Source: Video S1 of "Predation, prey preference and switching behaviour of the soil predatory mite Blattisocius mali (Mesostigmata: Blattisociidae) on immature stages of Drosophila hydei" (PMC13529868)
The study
The authors keep single females of the predatory mite B. mali, reared on flies or on acarid mites, with eggs, larvae or pupae of wild-strain Drosophila hydei, and test predation, prey choice and the effect of prey proportions.

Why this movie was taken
It belongs to side observations of how prey behave and are distributed in the cages. It shows first-instar D. hydei larvae 4 hours after a B. mali female was released. The cage is a conical hole in a plexiglass plate (12 mm across at the top, 5 mm at the bottom, 4 mm deep), with white filter paper as the floor and a glass coverslip on top. Single greyscale view, no fluorescent marker. Mite rearing type, prey numbers, frame interval and scale bar are not given.

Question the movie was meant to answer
Where are the first-instar larvae in the cage, and how do they move and behave relative to one another?

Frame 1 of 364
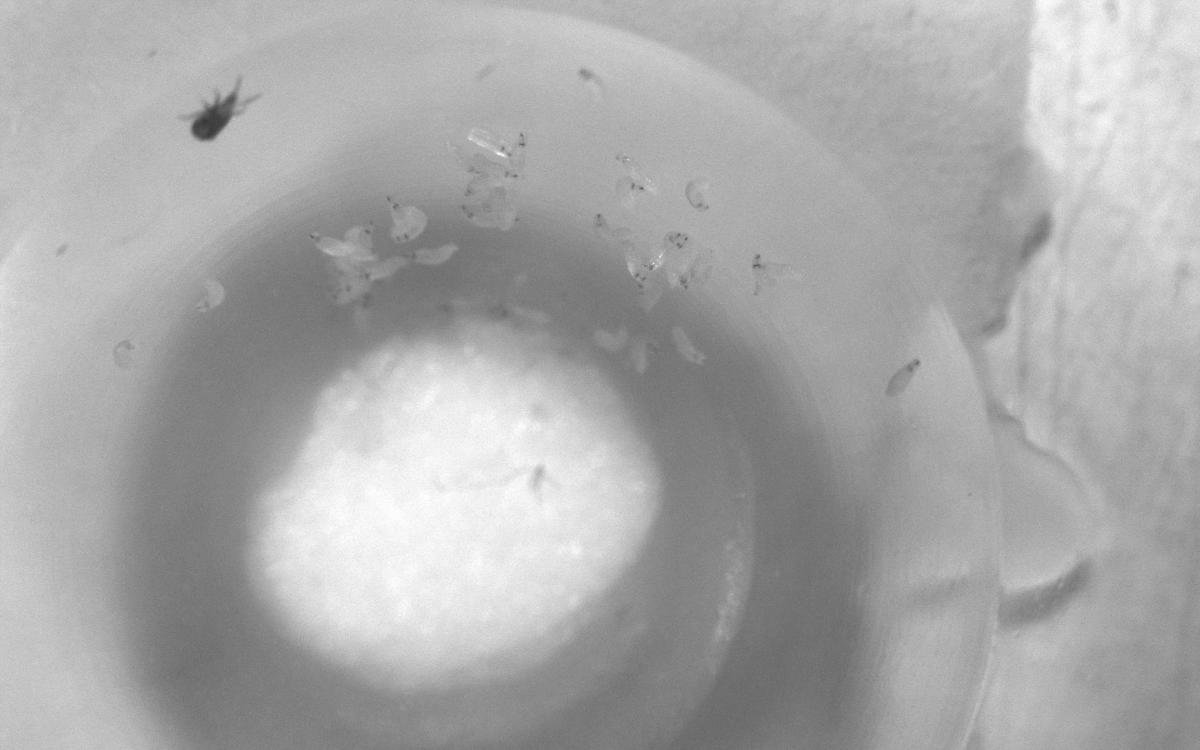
This is a small predator–prey arena: one *Blattisocius mali* female is enclosed with newly hatched *Drosophila hydei* larvae in a conical cage floored with filter paper. The mite has no eyes and in related predatory mites finds prey mainly by touch and chemical cues from its forelegs and palps, then pierces it with its chelicerae and takes up the body fluids. The larvae are legless and crawl by waves of body-wall contraction, anchoring with their mouth hooks. Their defences are probably a thin but mobile cuticle, wriggling and perhaps company, so where they sit and whether they cluster should affect how often the mite meets them. The movie asks about that distribution and behaviour.

Four hours after release, some two to three dozen larvae are in view, most of them off the paper and on the sloping wall. They are unevenly spread: most lie in a few touching groups along one side of the wall, with several singles further round. Their translucent bodies show dark specks, probably the mouthparts, and some are curled. The dark, legged animal higher up, away from the groups, is most likely the mite, about as long as a larva. It touches no prey here. Movement, feeding and whether the larvae attract each other cannot be judged from one frame; shared moisture or humidity could also gather them.

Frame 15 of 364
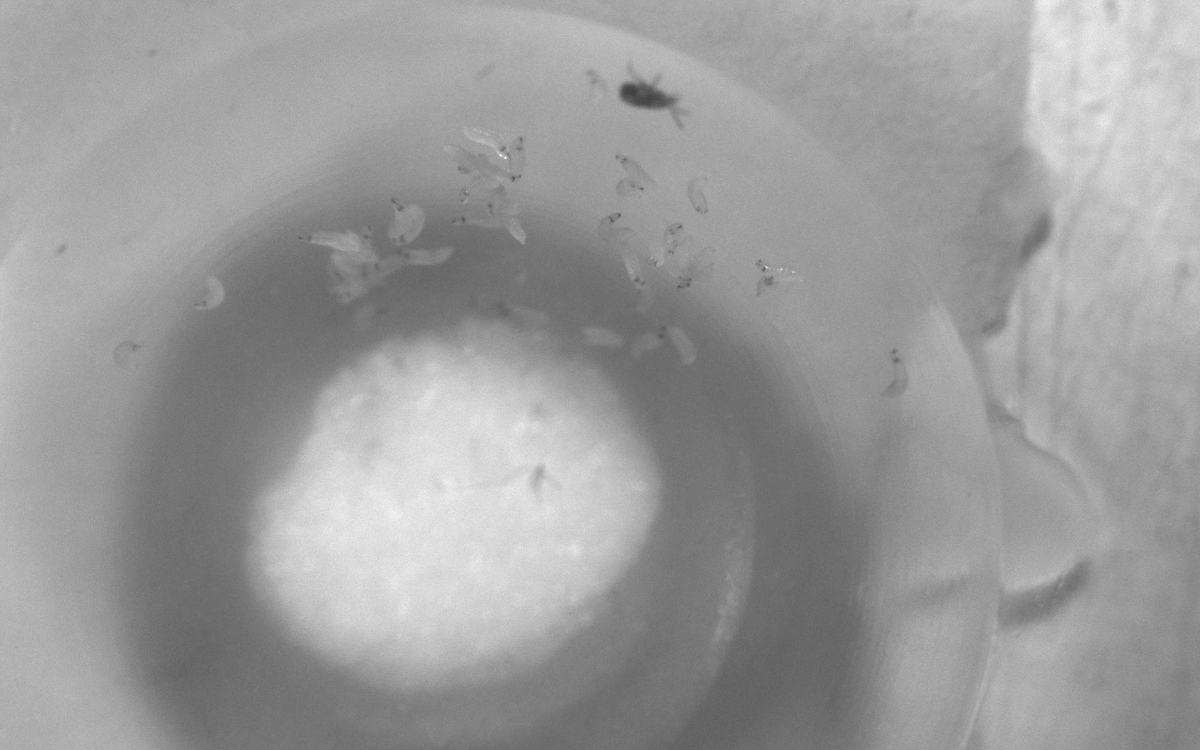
The mite is searching on foot while the larvae stay where they are and keep flexing, which confirms the dark, legged animal as the predator. She follows the upper wall around the rim, forelegs leading, and passes above the main larval groups rather than turning into them. Her pace drops from about two thirds of a body length per frame to about a fifth at frame 10, when a foreleg overlaps the mouth end of the lone larva close to the rim. She then walks over it at under half a body length per frame and goes on. The larva remains behind her, bent into a new posture. The slowing could be a brief tactile or chemical check, but the frames do not resolve contact, and she may be walking on the coverslip just above it. No attack or feeding is visible.

The larvae bend and extend in place: one at the lower edge of the upper group straightens outward. The lone larva on the side wall curls its mouth end right round by about frame 7 and straightens again by frame 13, with the mite far away. None clearly leaves its group, so the clusters hold even though their members are active. Probably these are head sweeps and wriggles rather than travelling crawls; nothing yet shows a coordinated response to the mite.

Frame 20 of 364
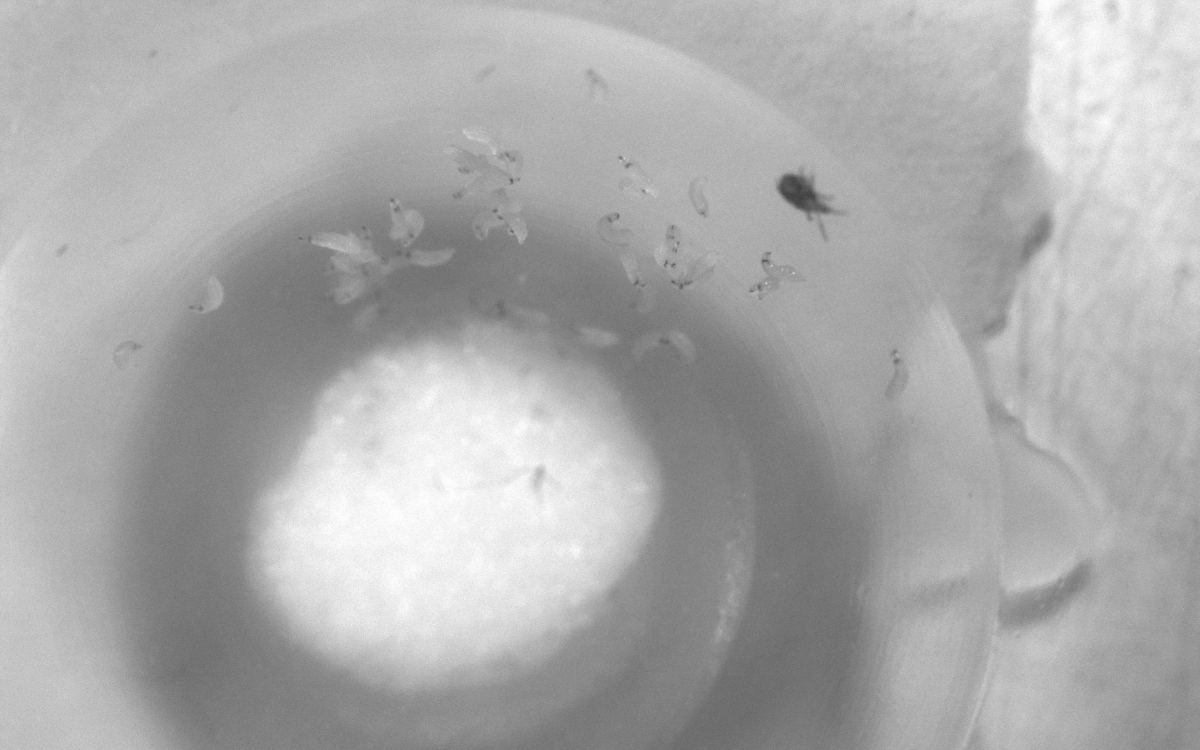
The mite keeps searching along the rim at a fairly steady pace, without the earlier slowing. She turns gradually with the curve of the wall and covers roughly three to four of her body lengths. Her forelegs, the main sensory legs in related mites, reach ahead and to the side, but she passes the small outer larval group about one to two body lengths away without turning in. Probably she is following the edge and relies on close-range cues, so larvae deeper on the wall go unmet. Satiation could also explain her passing by.

The larvae keep flexing without dispersing. In the outer group, one swings its front end away from its neighbour, starting before the mite is closest, while larvae in other groups bend and straighten too. This looks more like ongoing head sweeping than alarm, though a response to her cannot be excluded. The near-rim animal she passed earlier shows no clear movement now, so nothing suggests it was driven into flight.

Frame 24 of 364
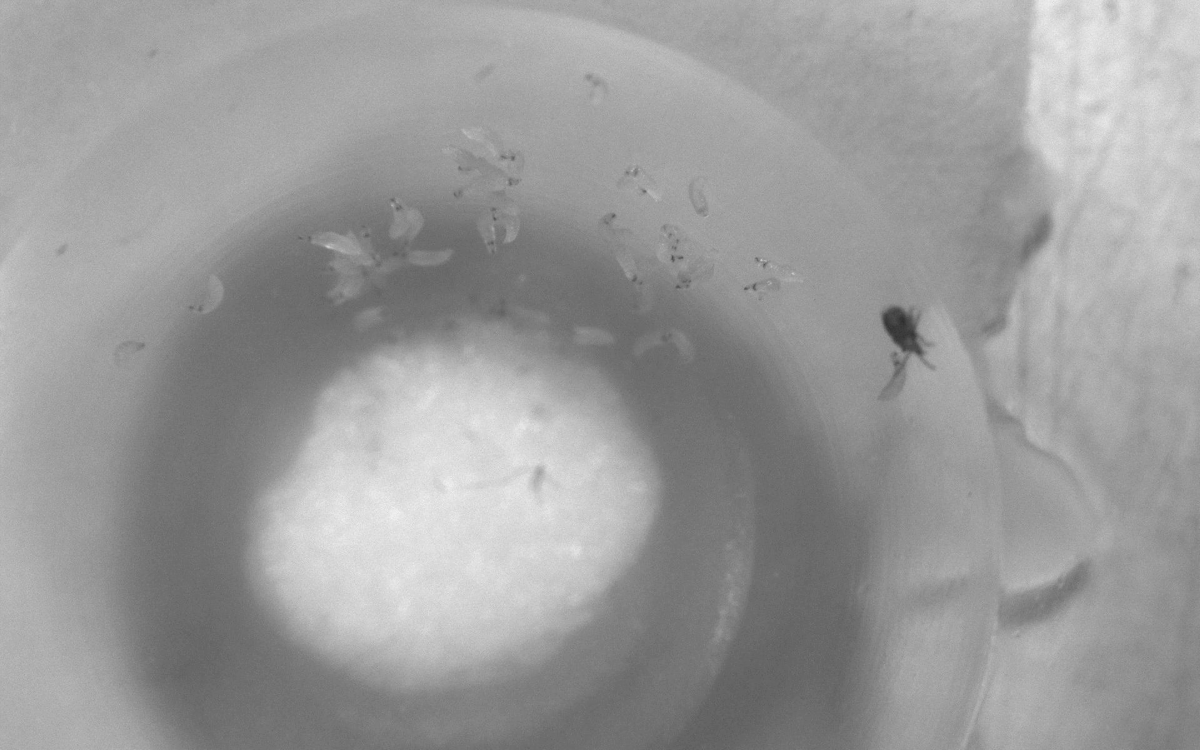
The mite's edge-following search now brings her to a larva, the lone one on the side wall near the rim. She approaches at a nearly constant pace, about three quarters of a body length per frame, with a foreleg extended toward the larva's front end, and by the last frame a foreleg overlaps it. This is probably first contact, a touch and taste check, although overlap at different depths is still possible. No bite or feeding is visible, and she has not clearly slowed.

The larva barely moves during her approach, then shifts its body to a straighter, more slanted posture as the leg arrives. The timing fits a touch response, though this larva made a larger swing on its own by frame 13. In *D. melanogaster*, gentle touch to the front end makes a crawling larva withdraw, hesitate and swing its head (PMC3514245); a similar reflex is possible here.

Larvae in the groups show no matching reaction. The outer group keeps flexing as she moves away, so any response appears local, and a solitary larva in her path is the one she meets.

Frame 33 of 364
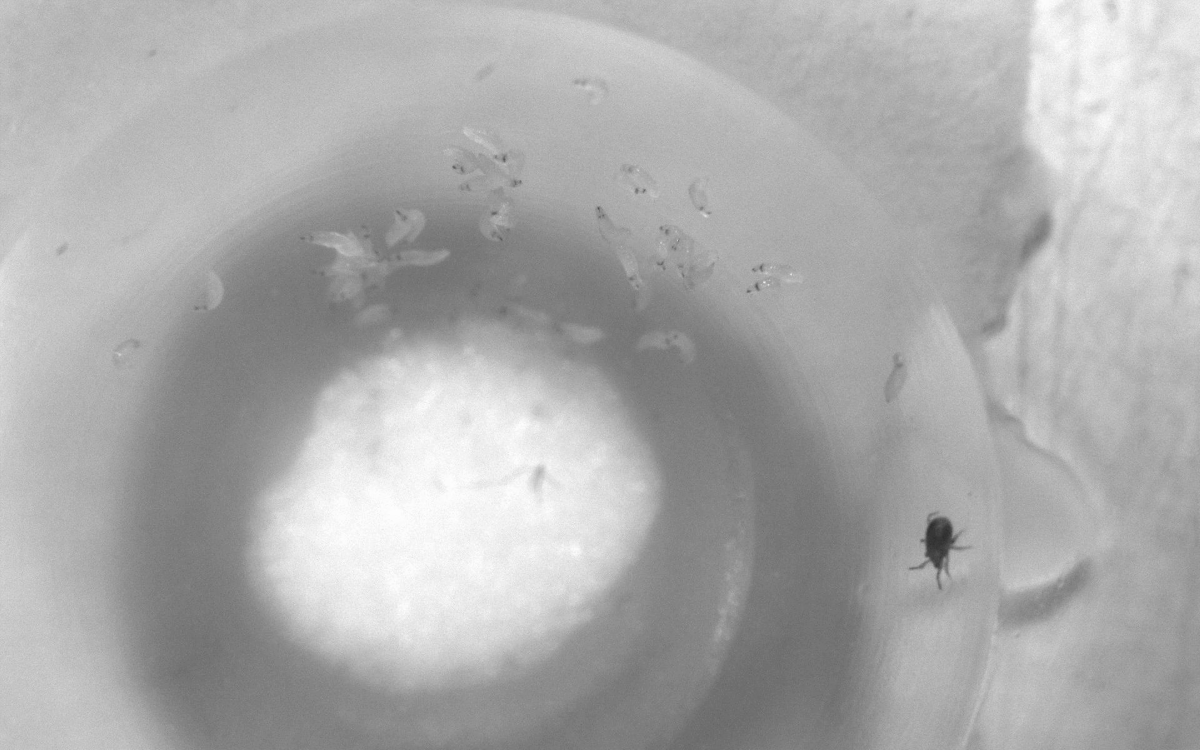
The mite leaves the lone side-wall larva without attacking it. She passes over or beside its front end and is already a body length beyond it a few frames later, still on her rim-following path. Grasping and sucking prey dry would require her to stop, so this was at most a brief touch. She may be sated, may not have recognised it as prey, or may have passed at a different depth. Her pace falls by about half shortly after the encounter, then recovers. Finally she almost halts and turns slightly, legs spread, just before a dark band on the wall, probably probing the surface.

The larva stays where it was, apparently intact, and settles into a straighter, more upright posture. Its swing was thus a local posture change, with no escape crawl.

The groups keep their places. One member of the middle group stretches out, and the near-rim larva uncurls with the mite far away, supporting spontaneous flexing over shared alarm.

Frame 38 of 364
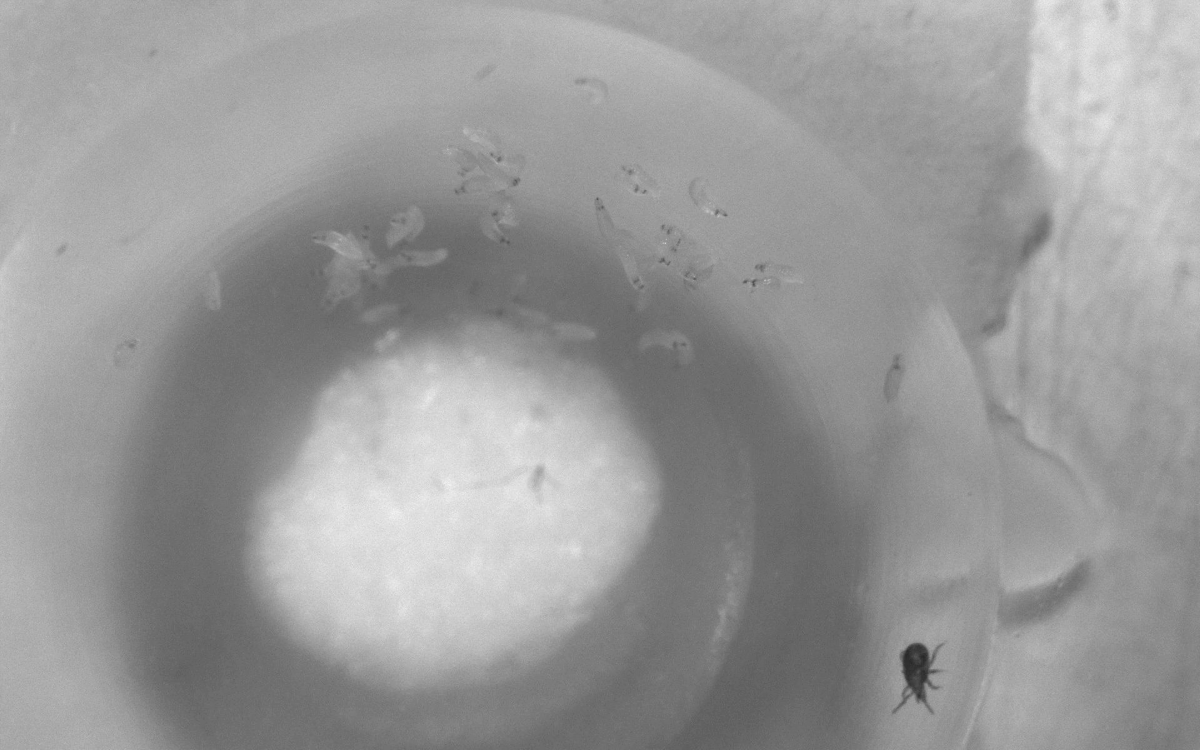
The mite keeps searching along the rim but in a stop-and-go way. She walks straight over the dark band where she had nearly halted, so it was no barrier. She then covers a bit under one body length per frame, comes almost to a standstill for one frame interval, and moves on more slowly with her forelegs spread ahead. No larva lies within reach when she stops, so this is not prey handling. Probably she is pausing to sample the surface or air with her front legs; simple resting between bouts of walking would look the same.

The lone side-wall larva keeps its place and its straight posture behind her, again giving no sign of injury or delayed flight. Far from her, larvae flex on their own schedules: a single beside the outer group bends and swings its mouth end outward, while one on the opposite wall uncurls. The clusters hold throughout, which further supports undirected wriggling over a shared alarm.

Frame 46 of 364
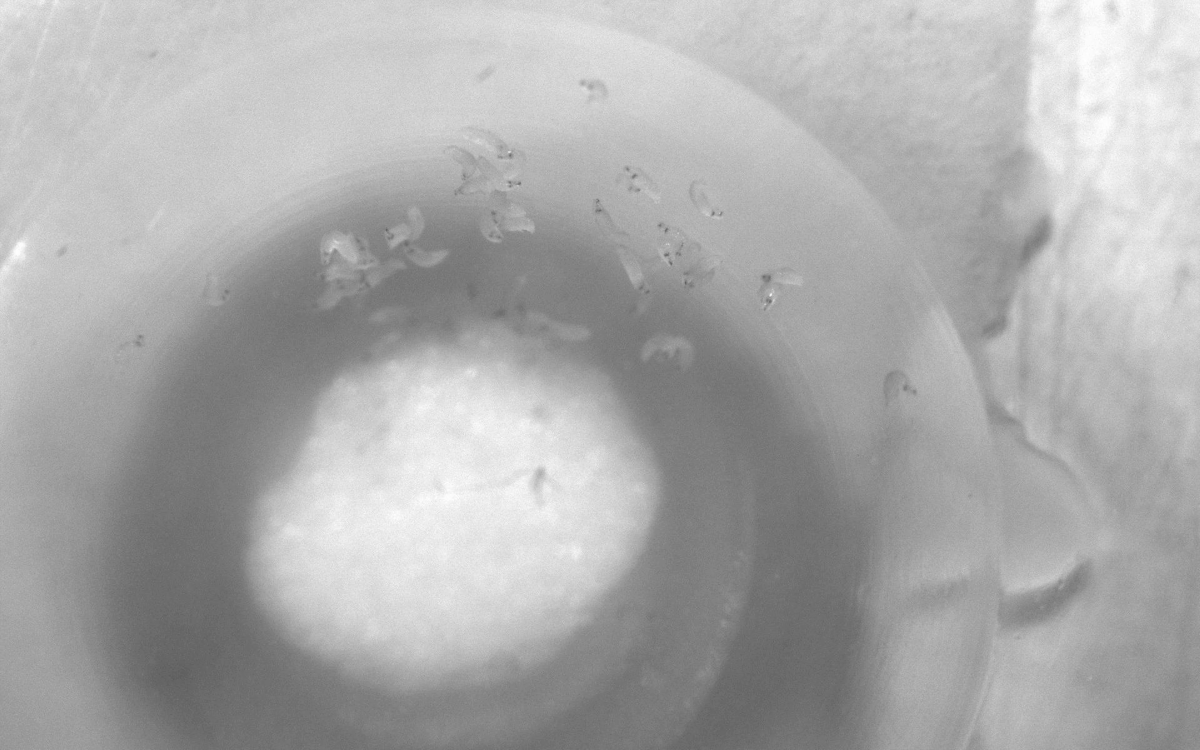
The mite walks on along the rim and out of view by about frame 42, so the larvae can now be watched with no predator in sight. She is still in the cage but in its unseen lower part, where any attack would be missed.

The larvae keep bending in place without her. The lone side-wall larva, which she probably touched earlier, bends its front end outward from about frame 41, when she is already several body lengths away, and ends up hooked. It therefore flexes on its own, which weakens the earlier touch-reflex reading without excluding it. One member of the outer group swings its mouth end toward the cage centre, and the near-rim larva curls more tightly. The single on the opposite wall stretches out and shifts its mouth end.

These movements are not synchronised, and the clusters persist. Probably the larvae are head-sweeping while their hind ends stay held to the moist wall. The fainter look of those near the paper partly reflects changed lighting.

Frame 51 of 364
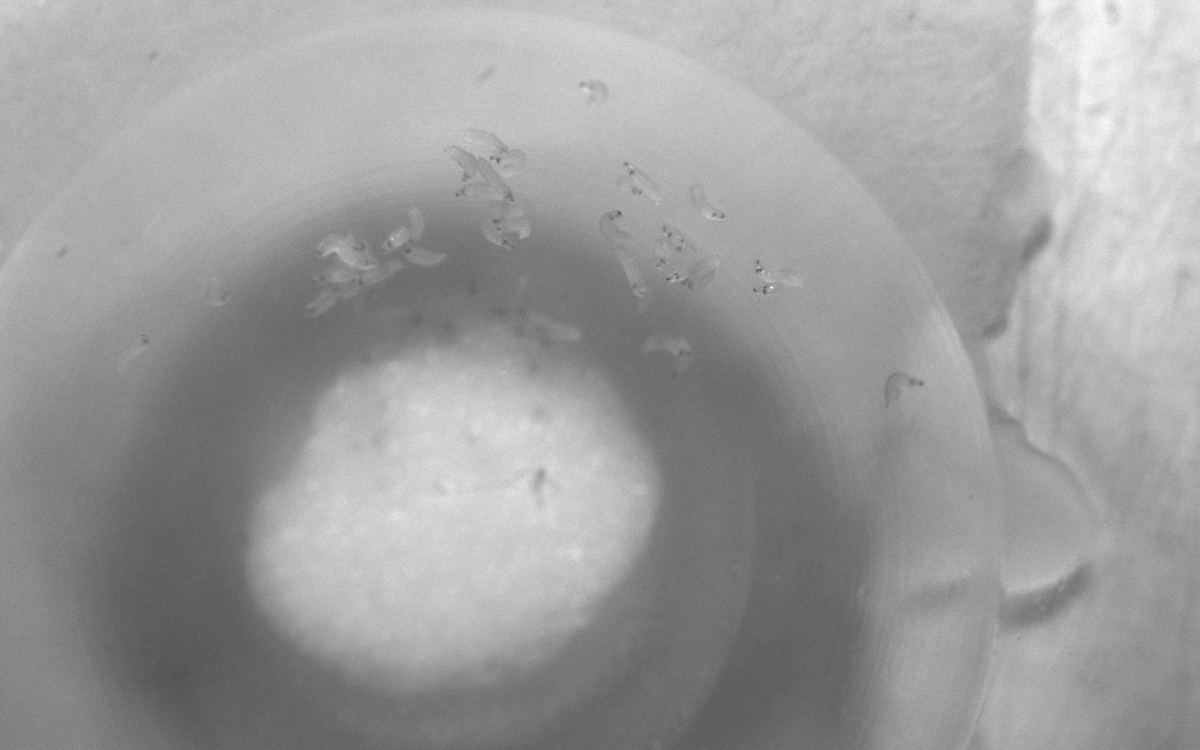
With the mite still out of view, the larvae keep head-sweeping from fixed positions, and this interval supports the idea that their hind ends act as the anchor. The lone side-wall larva pushes its mouth end further toward the rim within a frame and holds that hook while its rear stays put. In the middle group, one larva first keeps its front end stretched outward, then bends it back toward its neighbours around frame 50. An upper-group member straightens across the others, and the outer-group larvae shift their mouth ends while remaining together.

The moves differ in timing and direction, and no larva leaves its group, so nothing here suggests a shared alarm or active gathering. In *Drosophila*, head sweeps sample odour, moisture and texture before a larva chooses a crawling direction. Here the sweeps are not followed by crawling, probably because a surface film holds the bodies or the moist spot is acceptable; the frames cannot separate these.

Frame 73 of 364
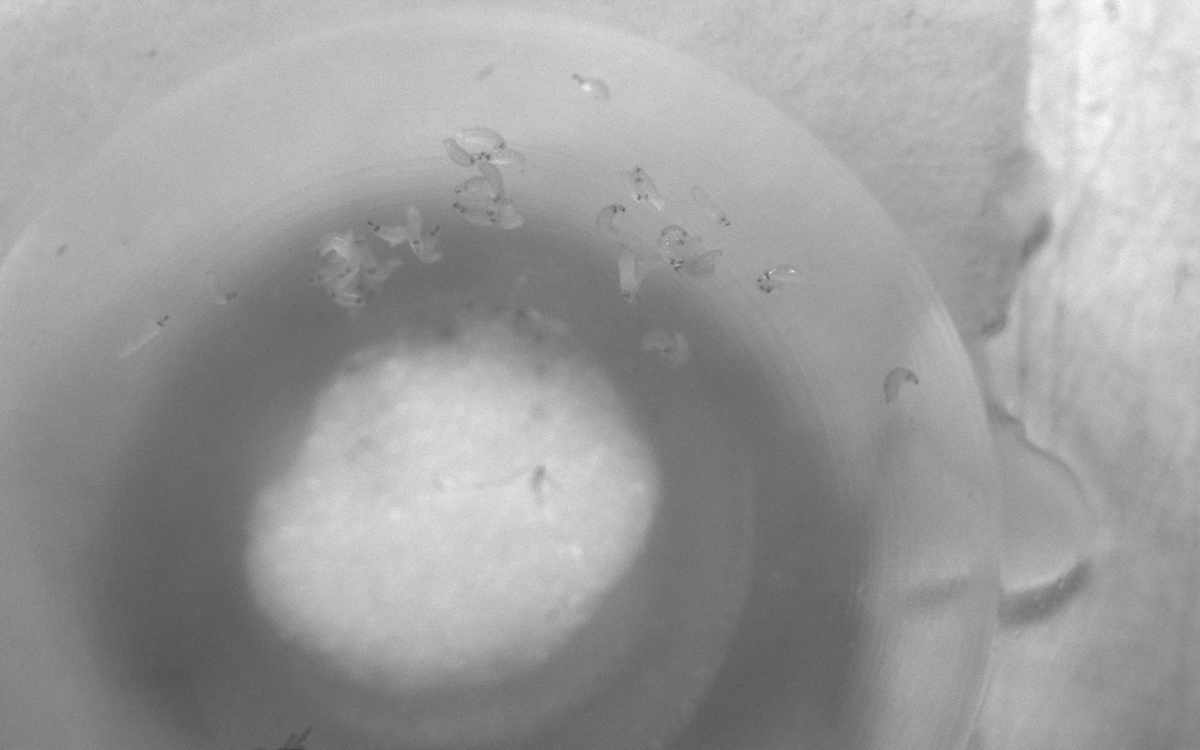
The mite probably comes back into view only in the last frame, when dark legs appear at the lower edge of the field, between the paper floor and the rim. If this is her, she has left the strict rim-following path, since she is well inside it, on the wall or possibly beneath the coverslip. No larva is visible beside her, and what she did while unseen is unknown.

The larvae again work against fixed rear ends. The single on the opposite wall stretches, shortens and stretches again along its axis, its mouth end advancing and withdrawing while its tail barely shifts. This resembles reaching or crawling strokes without progress, so adhesion by a surface film becomes somewhat more plausible, although voluntary probing remains possible. A larva projecting from the nearest group folds back among its neighbours by about frame 62, while one beside it later swings its mouth end outward. The lone side-wall larva loosens its hook. All groups persist, with members changing posture rather than place, before the mite is visible nearby.

